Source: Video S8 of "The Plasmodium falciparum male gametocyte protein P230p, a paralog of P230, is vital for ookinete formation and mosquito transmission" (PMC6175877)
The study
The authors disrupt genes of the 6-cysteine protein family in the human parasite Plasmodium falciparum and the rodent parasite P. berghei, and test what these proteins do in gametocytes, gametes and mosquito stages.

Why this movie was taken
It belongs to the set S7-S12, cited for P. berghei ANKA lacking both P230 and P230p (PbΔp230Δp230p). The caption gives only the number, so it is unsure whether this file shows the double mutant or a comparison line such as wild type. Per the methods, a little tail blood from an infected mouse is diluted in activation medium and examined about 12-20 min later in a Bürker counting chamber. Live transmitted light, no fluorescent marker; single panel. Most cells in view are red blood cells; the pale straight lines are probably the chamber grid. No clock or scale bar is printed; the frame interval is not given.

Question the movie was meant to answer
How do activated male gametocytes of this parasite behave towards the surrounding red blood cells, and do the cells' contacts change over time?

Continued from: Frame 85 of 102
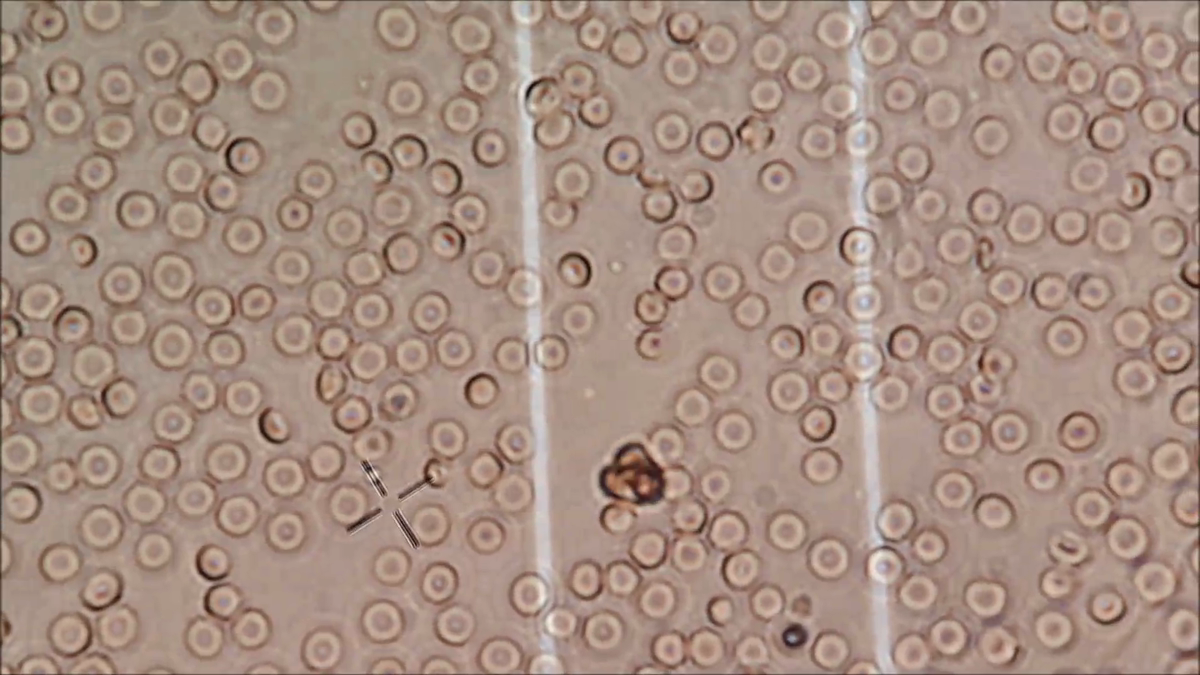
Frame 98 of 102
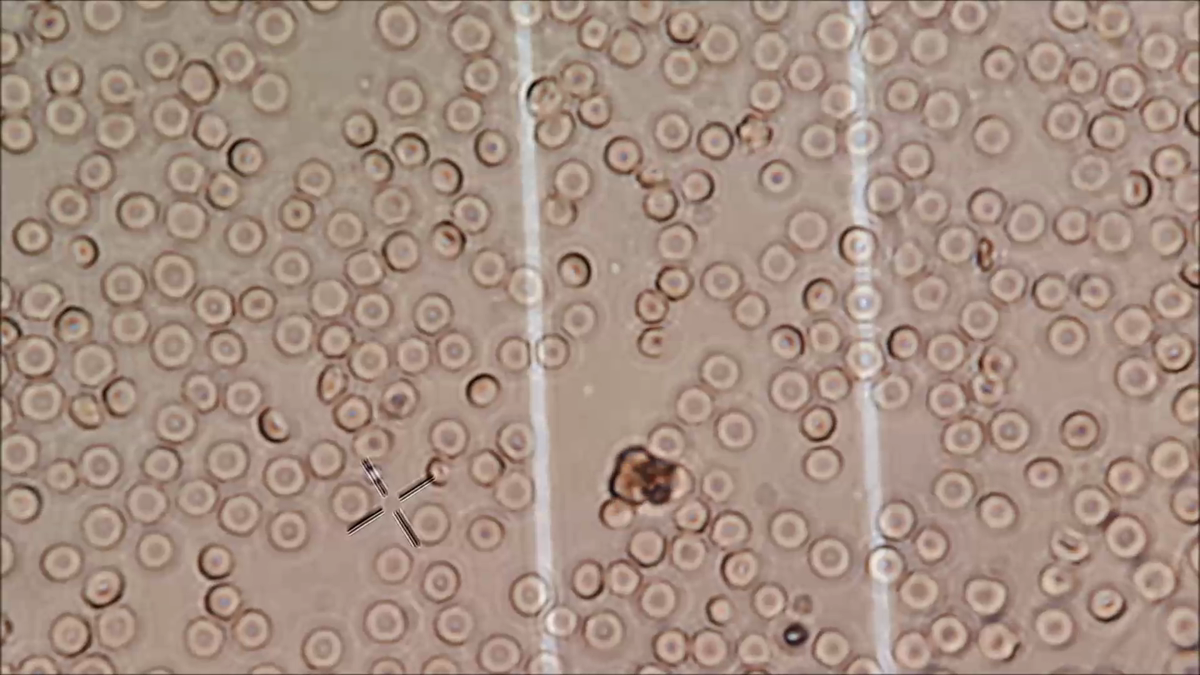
The exflagellation centre gathers its attached cells into one compact body, then spreads them again in a new arrangement. The rounder cell's loop narrows and tips against the core within the first few time points, after which its boundary is lost. The clump turns from angular to box-like, and finally broadens: a dark, folded knot forms on the side facing the pale neighbours, with a paler, open face opposite. Out-of-step gamete beats have probably turned and restacked the cells, though no gamete is resolved and I can no longer tell which cell is which.

The centre also moves a fraction of a cell's width toward those neighbours relative to the grid, or bulges that way, so its pulls do not always cancel. It now covers more of one pale cell and less of another; both stay in place, so neither is visibly dragged along. No cell is seen leaving, but continued attachment of each original cell is now inferred from the intact clump.

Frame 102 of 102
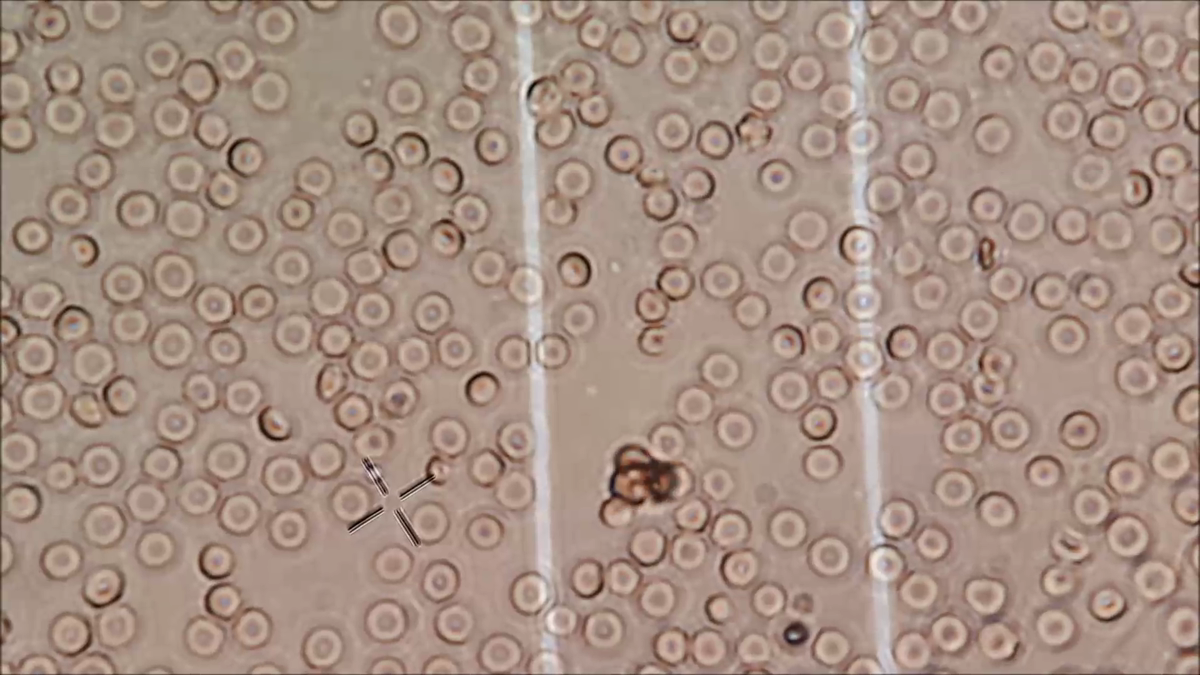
The exflagellation centre is still reshaping its red cells as the movie ends, and one that had been lost in the stack separates again. The box-like body first becomes notched. Then, over the last two time points, a small arch with a pale interior lifts from its outer edge, set off from the core by a dark line. It lies where the rounder cell was last outlined, so it is probably that cell rocking open again on a lasting attachment, though its identity was not followed throughout. The folded knot meanwhile draws up beside the core, as if pulled by different gametes, which remain unresolved.

Across the movie, contacts appear selective and durable: the clump survives repeated bending and turning with no cell seen leaving. Pale neighbours are touched or overlapped without visible recruitment, although the one the core lay over was shifted by a fraction of its width, so a loose contact there is possible. The folded cell's continued attachment is inferred. P230 alone was already known to be dispensable for such centres in P. berghei (PMC2851734); if this is the double mutant, losing P230p as well does not abolish them, but one centre cannot show whether binding is less frequent or weaker.

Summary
An activated *P. berghei* male gametocyte probably sits inside a clump of about four to six red cells and works them as an exflagellation centre. In other work, dynein-driven gametes beat while tethered to the parent cell and stick to nearby red cells. Here parent and gametes stay unresolved, so activity is read from red-cell deformation. From frame to frame the clump changes about five times as much as other touching red cells, and it never stops, though it is quietest around frames 49-60. No time scale is given, so times are frame numbers.

The clump is already formed at frame 1 and changes shape by frame 5, while free cells shift only with the grid. Its core becomes angular by frame 29, fans briefly over a neighbour, and rounds off by 33. Between frames 24 and 50 the centre creeps about a third of a red-cell width, and from 36 to 49 it swivels about an eighth of a turn; then it mostly reshapes in place. By frame 71 both side cells are packed into dark masses; the folded one reopens by 75, the rounder by 80. Between 85 and 98 the stack rearranges and moves or bulges about a fifth of a cell. At frame 102 an arch, probably the rounder cell, lifts out again.

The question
The movie answers the question partly. It supports an active centre that probably holds several red cells by firm, flexible contacts. The contacts change shape, tilt and load repeatedly (frames 5, 29, 36, 71-80, 102), but no cell is seen joining or leaving. The folded cell is not separately outlined from frame 80, and identities are lost by frame 98, so persistence of every contact is inferred. How contacts form was not recorded, because the clump exists at frame 1. Earlier work found that *P. berghei* males lacking P230 alone form such centres about as often as wild type (80% against 85%), unlike *P. falciparum* (PMC2851734). If this is the double mutant, the movie adds that P230p does not explain that difference by standing in for P230. With one centre and an uncertain line, weaker or rarer binding cannot be judged.

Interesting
1. Overlapped neighbours are not recruited (frames 33-36, 49, 69), but one is disturbed. The cell under the core's far edge moves about a sixth of its width toward the centre between frames 28 and 48, then slips back and sideways at 68-71, while free cells hold still. It may be loosely stuck, pushed, or tilted by the core on top of it. I am fairly sure of the movement, but not of the cause. Firm binding may need a flagellum to touch the membrane, a receptor some cells lack, or an early sticky period. Test: place fresh red cells against centres of different ages with optical tweezers, and compare reticulocytes, mature cells and sialidase-treated cells.

2. The centre travels little for all its churning, yet creeps and swivels (frames 24-50). Gametes beating out of step may only sometimes produce net force or torque. Confidence is moderate, as restacking could imitate turning. Test: film labelled axonemes at high speed and compare their beat phases with the movement.

3. Red cells recover after tight, dark packing (frames 71-80), so lysis is unlikely. The spectrin skeleton probably lets them yield without breaking contact. I am fairly sure of the recovery, less so of its role. Test: stiffen red cells with low-dose diamide or glutaraldehyde, then measure detachment, with controls for altered adhesion.

